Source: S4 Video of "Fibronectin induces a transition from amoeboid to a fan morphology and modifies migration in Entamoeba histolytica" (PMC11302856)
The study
The authors film trophozoites of this human gut parasite (strain HM-1:IMSS) moving on non-coated or fibronectin-coated glass, and compare adhesion, shape, migration and intracellular mechanics.

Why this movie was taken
It is the non-coated glass case; a companion movie shows fibronectin. A live, freely moving trophozoite labelled with the dye CellTracker Red was imaged by spinning-disk confocal (63x oil objective). The raw fluorescence is grey. BioFlow software follows intensity movement and, using continuum mechanics equations, estimates values inside the cell, overlaid in colour from blue (low) to red (high). Three panels show the same cell; from the caption order they should be, left to right, pressure, intracellular flow velocity (arrows) and force, though the panels carry no names. Force and pressure are relative to cell viscosity. Scale bar 10 µm. No clock is printed; related figure snapshots are 110 ms apart. The small bright spot outside the cell is not identified.

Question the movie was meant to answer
How are pressure, cytoplasmic flow and force distributed inside a trophozoite moving on non-coated glass, and how do they change over time?

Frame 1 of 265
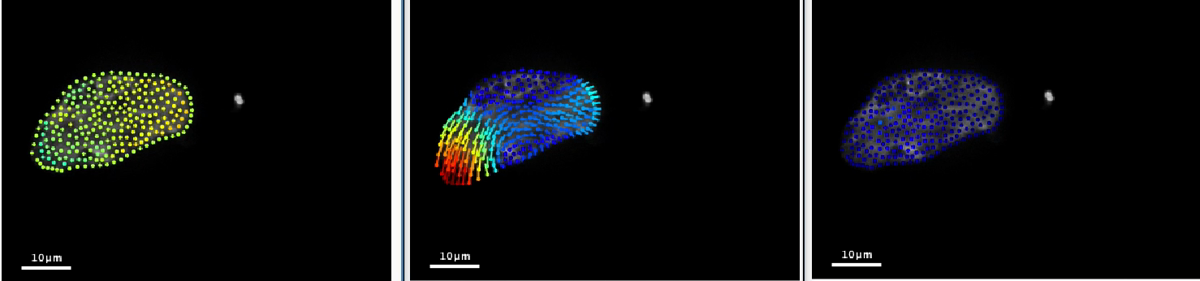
The system is a single *Entamoeba histolytica* trophozoite, about 34 µm long, whose CellTracker Red-labelled cytoplasm provides the texture that BioFlow tracks. In amoebae of this kind, an actomyosin cortex surrounds fluid, vacuole-rich endoplasm. Cortical contraction raises internal pressure, and where the cortex weakens or detaches from the membrane, cytoplasm pushes out a bleb-like pseudopod. Adhesion to the substrate turns this into movement. Here the glass is uncoated, so the experiment asks how pressure, flow and force are arranged without added fibronectin, the matrix ligand used in the companion movie.

The cell is already polarised and streaming. Reading the blunt ends of the vectors as their heads, cytoplasm moves inward from the rounded end, through the cell's middle, then bends and speeds up into the opposite end, where the fastest vectors reach past the cell outline. That end is probably an advancing pseudopod and the rounded end a retracting rear; the flanks are nearly still. Estimated pressure is somewhat higher toward the rounded end and lower at the fast-flowing end, as expected if rear contraction drives the flow; the same rear-to-front gradient was reported in other migrating trophozoites [PMC5569094]. Force is uniformly low, so fast streaming does not yet coincide with high estimated force. These values are model-derived and relative to viscosity, and one frame cannot establish net migration.

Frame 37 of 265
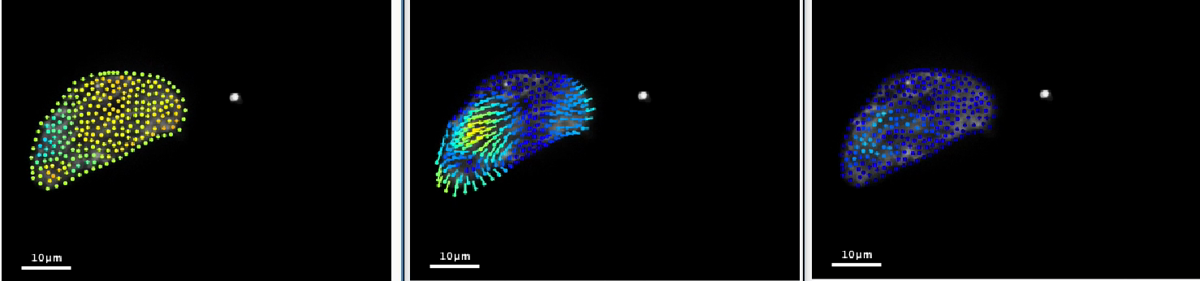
The trophozoite advances by pushing its pseudopod forward while drawing in its rear. The narrow tip has extended about 4 µm and the rounded end has retracted by about 1 µm, which supports the front and rear proposed earlier. The opening image is held through frame 28, so this advance comes from only the last few images.

The smooth rear-to-front stream persists at first, then becomes uneven late in the interval. The rear still flows inward and the tip margin points outward, but much of the middle is nearly still. In the front third, a separate fast patch carries endoplasm forward, fanning toward the tip and the convex flank, while the core just behind the tip is slow. Here estimated force rises modestly for the first time, beside a low-pressure zone along the convex flank, while pressure is locally higher near the tip.

Forward-moving endoplasm may be running into resistance at the tip, perhaps from a re-formed actin cortex, so that it piles up there and is deflected toward the sides. A vacuole shifting through the optical section could also distort the local estimate, so the isolated fast patch remains tentative.

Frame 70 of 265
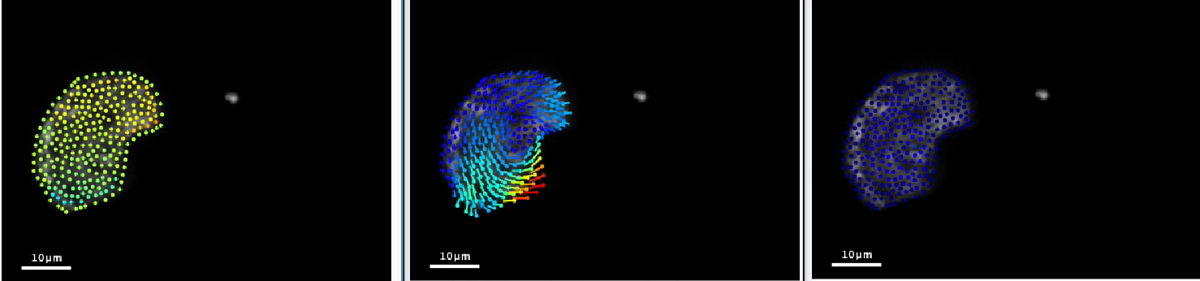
The trophozoite changes heading by opening a new pseudopod on the flank just behind its old tip. The old tip stops advancing, then the neighbouring flank bulges out by several micrometres, while the rear retracts about 5 µm. The cell bends into a kidney shape, with its concave side between the rear and the new lobe.

The isolated fast patch merges within a few frames into a continuous rear-to-front stream, and outflow appears on the flank almost at once. This fits endoplasm blocked at the old tip being diverted sideways to a weaker stretch of cortex. The stream curves around a nearly still zone at the concavity and speeds up into the lobe, whose margin carries the fastest vectors of this interval, while the outer, convex flank stays almost motionless. Lower estimated pressure shifts toward the lobe and remains higher at the rear, consistent with rear contraction pushing endoplasm toward a locally weakened cortex; cortex and myosin are not labelled, so this is inferred.

The modest force patch fades and force stays uniformly low even as flow peaks, so fast outflow here again needs no high estimated force.

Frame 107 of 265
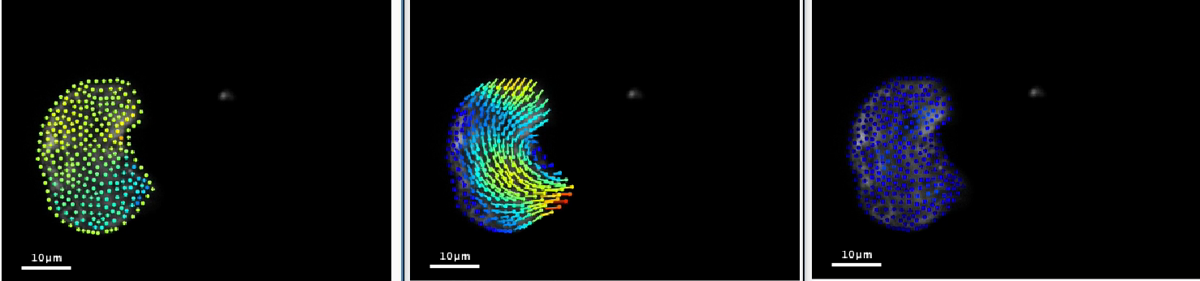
The trophozoite keeps testing one front, shifting its outflow site between neighbouring parts of it rather than committing to one lobe. Outflow into the flank lobe fades and streaming slows through the cell. The old tip then restarts, so its earlier stop was only a pause. The fastest outflow next sweeps along the front edge from the old tip back to the flank, where a pointed lobe pushes out in the last frames.

The rear draws in about 4 µm over the interval at a nearly steady pace, even while the outlets fade and switch, and retracts over a larger area only in the final surge. In that surge, rear inflow speeds up together with flow through the middle and into the lobe. Such coupling fits a steadily contracting rear displacing nearly incompressible endoplasm toward whichever stretch of cortex currently yields, though the cortex itself is unseen. Estimated pressure falls in the new lobe and stays higher toward the rear.

The convex flank and the concavity remain almost still, perhaps as stiffer or adherent cortex. Force stays low with only faint local rises, so even cell-wide streaming needs little estimated force.

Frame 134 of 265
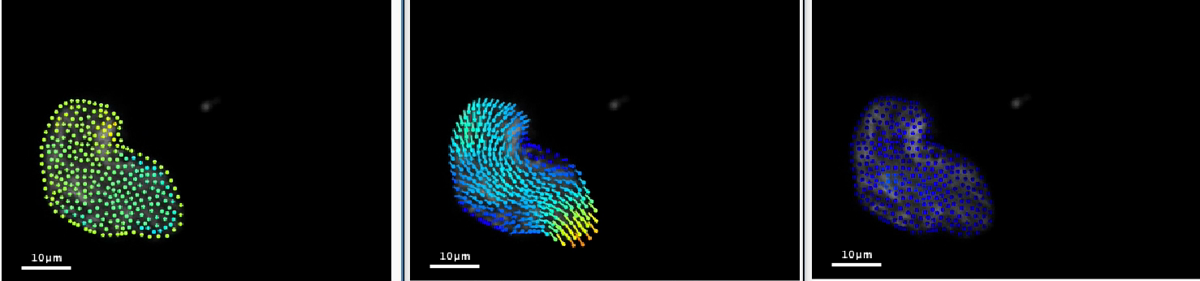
The trophozoite now commits to the flank lobe, turning it into its leading pseudopod. The lobe grows by roughly 7 to 9 µm and broadens from a point into a rounded front, while the rear draws in about 4 µm, faster than before, and the old tip is absorbed into the nearly still side of the body.

Early outflow is fastest at the lobe margin, then slackens. Estimated pressure climbs at the rear as the lobe stays low, and force rises strongly in the rear and the lobe's base. Flow then peaks through the lobe's base, while force weakens and concentrates beside a nearly still patch of body. Pressure then drops and evens out, force collapses and the front briefly slows. A second, smaller pulse follows: flow through the body and modest force return, outflow swings to the lobe's outer side, and the front gains again before force fades.

This order fits a rear contraction driving endoplasm through a yielding front, although steep velocity gradients could also raise the estimate. It corrects my view that strong streaming needs little force: its acceleration can coincide with a brief burst. Part of the convex flank finally moves too, perhaps releasing its adhesion.

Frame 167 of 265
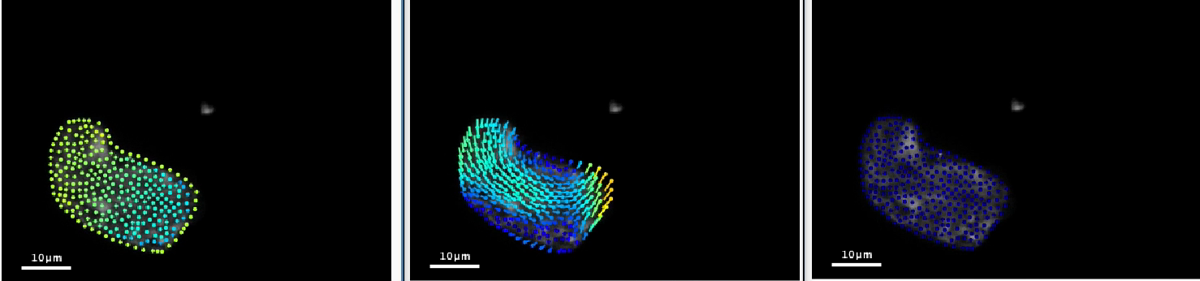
The trophozoite stalls its flank lobe and redirects its outflow to the opposite shoulder of the same broad front, swinging its heading toward the concave side. Lobe outflow fades first and streaming slows through the whole cell. Inward flow then recovers modestly at the rear while most of the front is still nearly motionless, strengthens through the middle, and finally bursts out at the shoulder, where weak outflow had already begun. The rear draws in about 4 µm and the front gains roughly 3 µm.

The rear margin never stops retracting. While the front stalls, the cell's sectioned area shrinks by about 7%, so endoplasm is probably being displaced above or below the optical section until the shoulder yields. Estimated pressure stays higher at the rear during the stall, then eases there and drops across the front as the shoulder opens. Rear retraction does not quicken first, so yielding at the front may set the timing while the rear keeps pushing. Perhaps cortex rebuilt under the old lobe blocked it; a small, weakening outlet lingers there.

Force rises briefly in the mid-body as the stream accelerates, then collapses before the fastest outflow is seen, so the burst again accompanies acceleration. The convex flank is largely still again, so any release was temporary.

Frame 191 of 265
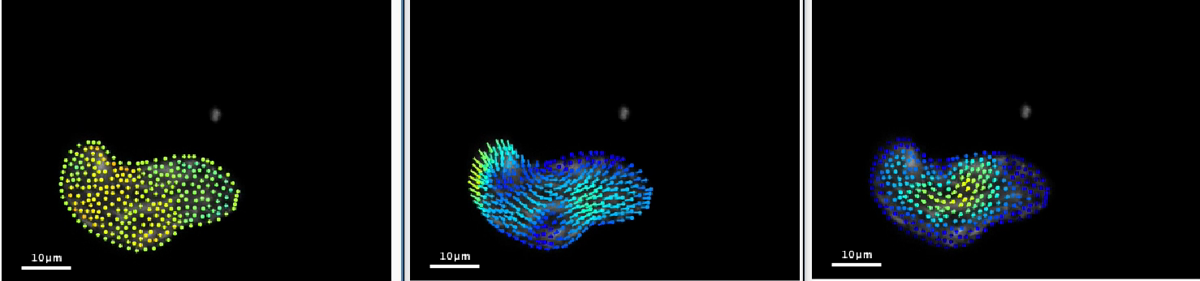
The trophozoite turns the yielding shoulder into a single leading pseudopod, which advances about 8 µm while the rear draws in 4 to 5 µm. Outflow comes in two pulses. The first sweeps the shoulder margin and slackens, then a stronger one streams from rear to tip, straightening the heading. The old flank lobe stays behind as a nearly still bulge, so the cell has abandoned that outlet.

Estimated pressure climbs at the rear as the second pulse builds and stays low in the pseudopod, again fitting rear contraction feeding a yielding front. It then evens out as flow declines, although the rear margin keeps retracting.

Force stays low in the sampled frames through both flow peaks, then rises sharply in the mid-body as the stream slows, between nearly still patches. This corrects my link between force and acceleration: bursts can also accompany deceleration. Perhaps endoplasm meets resistance as a cortex re-forms, or the estimate responds to abrupt changes in velocity.

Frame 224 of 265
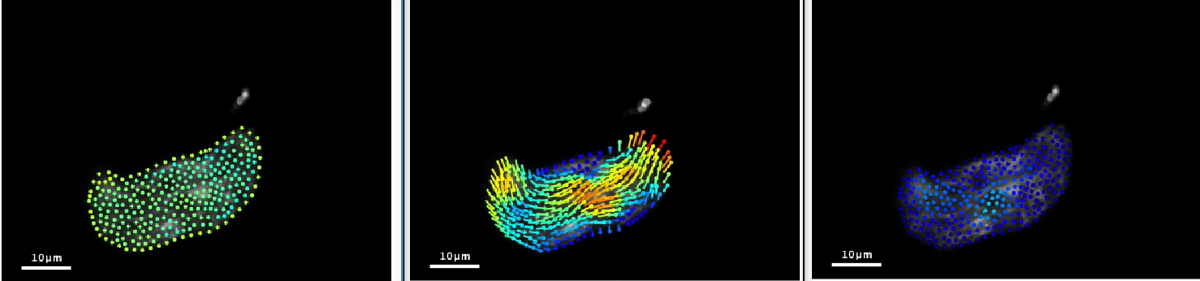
The trophozoite recharges and redirects its leading pseudopod: a rear contraction drives one strong surge that bends the front toward the concave side, where it gains roughly 8 to 10 µm as the rear draws in 5 to 6 µm. Flow picks up through the middle first; estimated pressure then climbs at the rear while rear and mid-body flow accelerate, and finally the fastest outflow reaches the turned tip. The concave flank stays nearly still, so it probably acts as a stiffer wall that the stream bends around. The abandoned flank lobe starts moving again and is smoothed into the body.

The steepest rear-to-front pressure difference, strong core streaming and the highest force occur together, supporting pressure-driven flow sheared between slow flanks. Pressure then evens out and force collapses while the tip continues outward. The final velocity field repeats an earlier one, so it does not show a second surge.

The previous force burst, which I tied to deceleration, now looks more like the start of this surge.

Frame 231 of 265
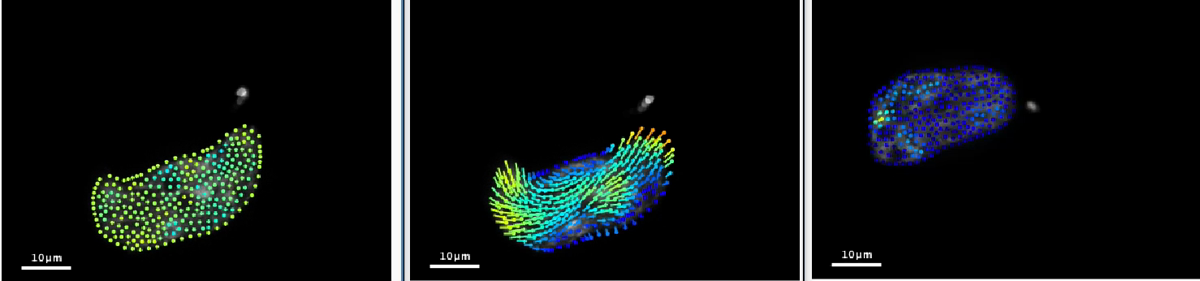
The trophozoite keeps the same heading as its advance wanes. The rear still draws in by just under 1 µm, while the pseudopod gains much less area than before. The velocity map cannot show how streaming changes here, because it is replaying an earlier part of the surge; the slowing is read from the outline alone. Estimated pressure recovers through the rear half and also near the tip, with its lowest values in patches across the front half of the body. The rear-to-front difference has therefore largely faded, so the contracting rear may now be meeting a front that resists.

Force rises again in an oblique band crossing the mid-body toward the front, beside a bright patch of cytoplasm. Endoplasm slowing against the stalled front, or a vacuole disturbing the flow estimate, could produce it.

The final force map shows the cell in another shape and position, apparently a restarted clip, so it reveals neither a force collapse nor a jump to the rear. Pressure and force still showed the same cell state until then, so the force rise beside recovering pressure is a fair comparison, whereas neither can be ordered against flow.

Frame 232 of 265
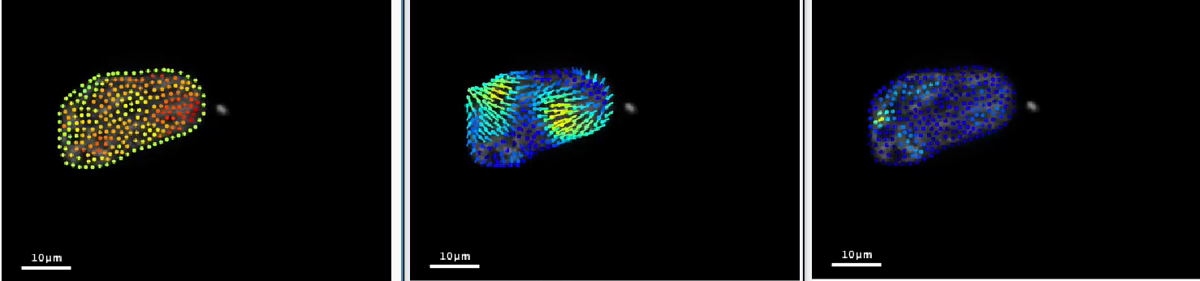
The trophozoite does not visibly act over this step. Its whole body and the outside spot change position together, and its front-rear axis is opposite to that of the previous frame, all within one frame. This is far too abrupt for crawling, so the pressure and flow maps have restarted and now join the force map, which is unchanged. The cell has its opening heading, but its front lies about 6 µm short of, and its rear about 2.5 µm behind, their positions in the first frame. This is therefore probably a moment just before the movie's opening, and the surge's ending remains unseen.

The three maps share one outline and can be compared. Endoplasm moves inward from the rounded rear, where estimated pressure is highest, and outward toward the broad opposite end, where pressure is lower overall, again fitting rear contraction feeding a yielding front. Yet these two streams are separated by a nearly still middle. Endoplasm may be passing above or below the optical section, or local texture may hide its motion. Force is mostly low, but peaks modestly near the front margin, so local force need not sit in the mid-body.

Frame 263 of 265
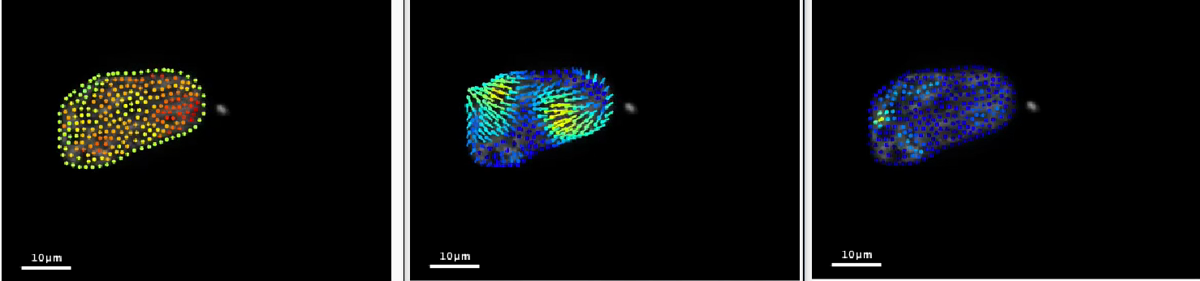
The trophozoite shows no new behaviour here: its outline, cytoplasmic texture, pressure, flow and force all stay the same. This is almost certainly a held image rather than a pause in migration, because the velocity map still reports brisk inflow at the rear and outflow at the front. In a cell really streaming like that, the vacuole-rich endoplasm would shift and the margin would move, as they did within similar intervals earlier.

The nearly still middle between the two streams, the high rear pressure and the small force peak near the front margin are therefore one moment shown repeatedly, not a steady state the cell maintains. They neither strengthen nor weaken the proposal that rear contraction feeds a yielding front, and how the last surge ended remains unknown.

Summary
A trophozoite on uncoated glass crawls by streaming endoplasm from a retracting rear into whichever part of its front yields. Known amoeboid mechanics suggest actomyosin contraction squeezes the rear while a weakened cortex opens the front, but neither was labelled here. No clock is printed, so times are frame numbers.

The cell starts polarised (an image held to frame 28) and extends its tip until streaming becomes uneven (by 37). A neighbouring flank lobe then opens and bends the cell into a kidney shape (37–70). Outflow alternates between old tip and flank (70–107) before the flank lobe becomes the leading pseudopod in two pulses (107–134). That lobe stalls, and outflow moves to the shoulder toward the concave side (134–167), which becomes a single pseudopod (167–191). One strong surge turns the front further (191–224), and its advance then wanes (224–231).

By 232 all maps show a restart, probably a moment just before the opening, and the image is then held. The cell therefore turns about by renewing outlets within one broad front, while its rear persists and never stops retracting.

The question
The movie answers partly. Estimated pressure is usually higher toward the rear and lower in the active front (frames 1, 107, 167), steepens before or during strong surges (107–134, 191–224), and evens out afterwards. Flow is pulsed: it enters from the rear, curves through the core and is often fastest at the advancing margin, while the flanks are nearly still (107, 167). Force is mostly low, with brief bursts in the rear, mid-body or pseudopod base (119–126, 159–166, 191–219). Earlier BioFlow work on this amoeba found force low during streaming and raised mainly at the retracting rear [PMC5569094]; here the strongest bursts overlap fast flow.

The three maps show the same cell state until 219, so their order can be compared up to there. From 220 the velocity map replays 208–219, so flow late in the last surge is unknown. The values are relative model outputs from one cell in one optical section, so this movie cannot establish the effect of fibronectin.

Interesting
1. The trophozoite steers by switching outlets while keeping one rear (70–191). A stable contractile rear may select among weak cortical sites, with rebuilt cortex closing old ones. The switching is clear; the mechanism is a guess. Imaging labelled F-actin and myosin II during switches, then inhibiting myosin, would test it.

2. The rear keeps retracting at 0.5 to 0.6 µm per image while the front stalls, and the sectioned area shrinks by about 7% before the shoulder opens (134–167). Rear retraction quickens only after the shoulder has opened (171–179). Front yielding, rather than a new rear contraction, may therefore set the timing of an outlet. Confidence is moderate: the outlines are clear, but this is one event in one section. Volume imaging, or locally ablating front or rear cortex, could test it.

3. The convex flank and the concavity often stay nearly still beside fast streams, yet abandoned lobes later move again (191–224). The flanks could be adherent or gelled cortex that channels flow and can soften. Stillness is well supported, but its cause is uncertain because weak texture could hide motion. Combining adhesion imaging by interference reflection or TIRF with tracked intracellular beads would separate these explanations.

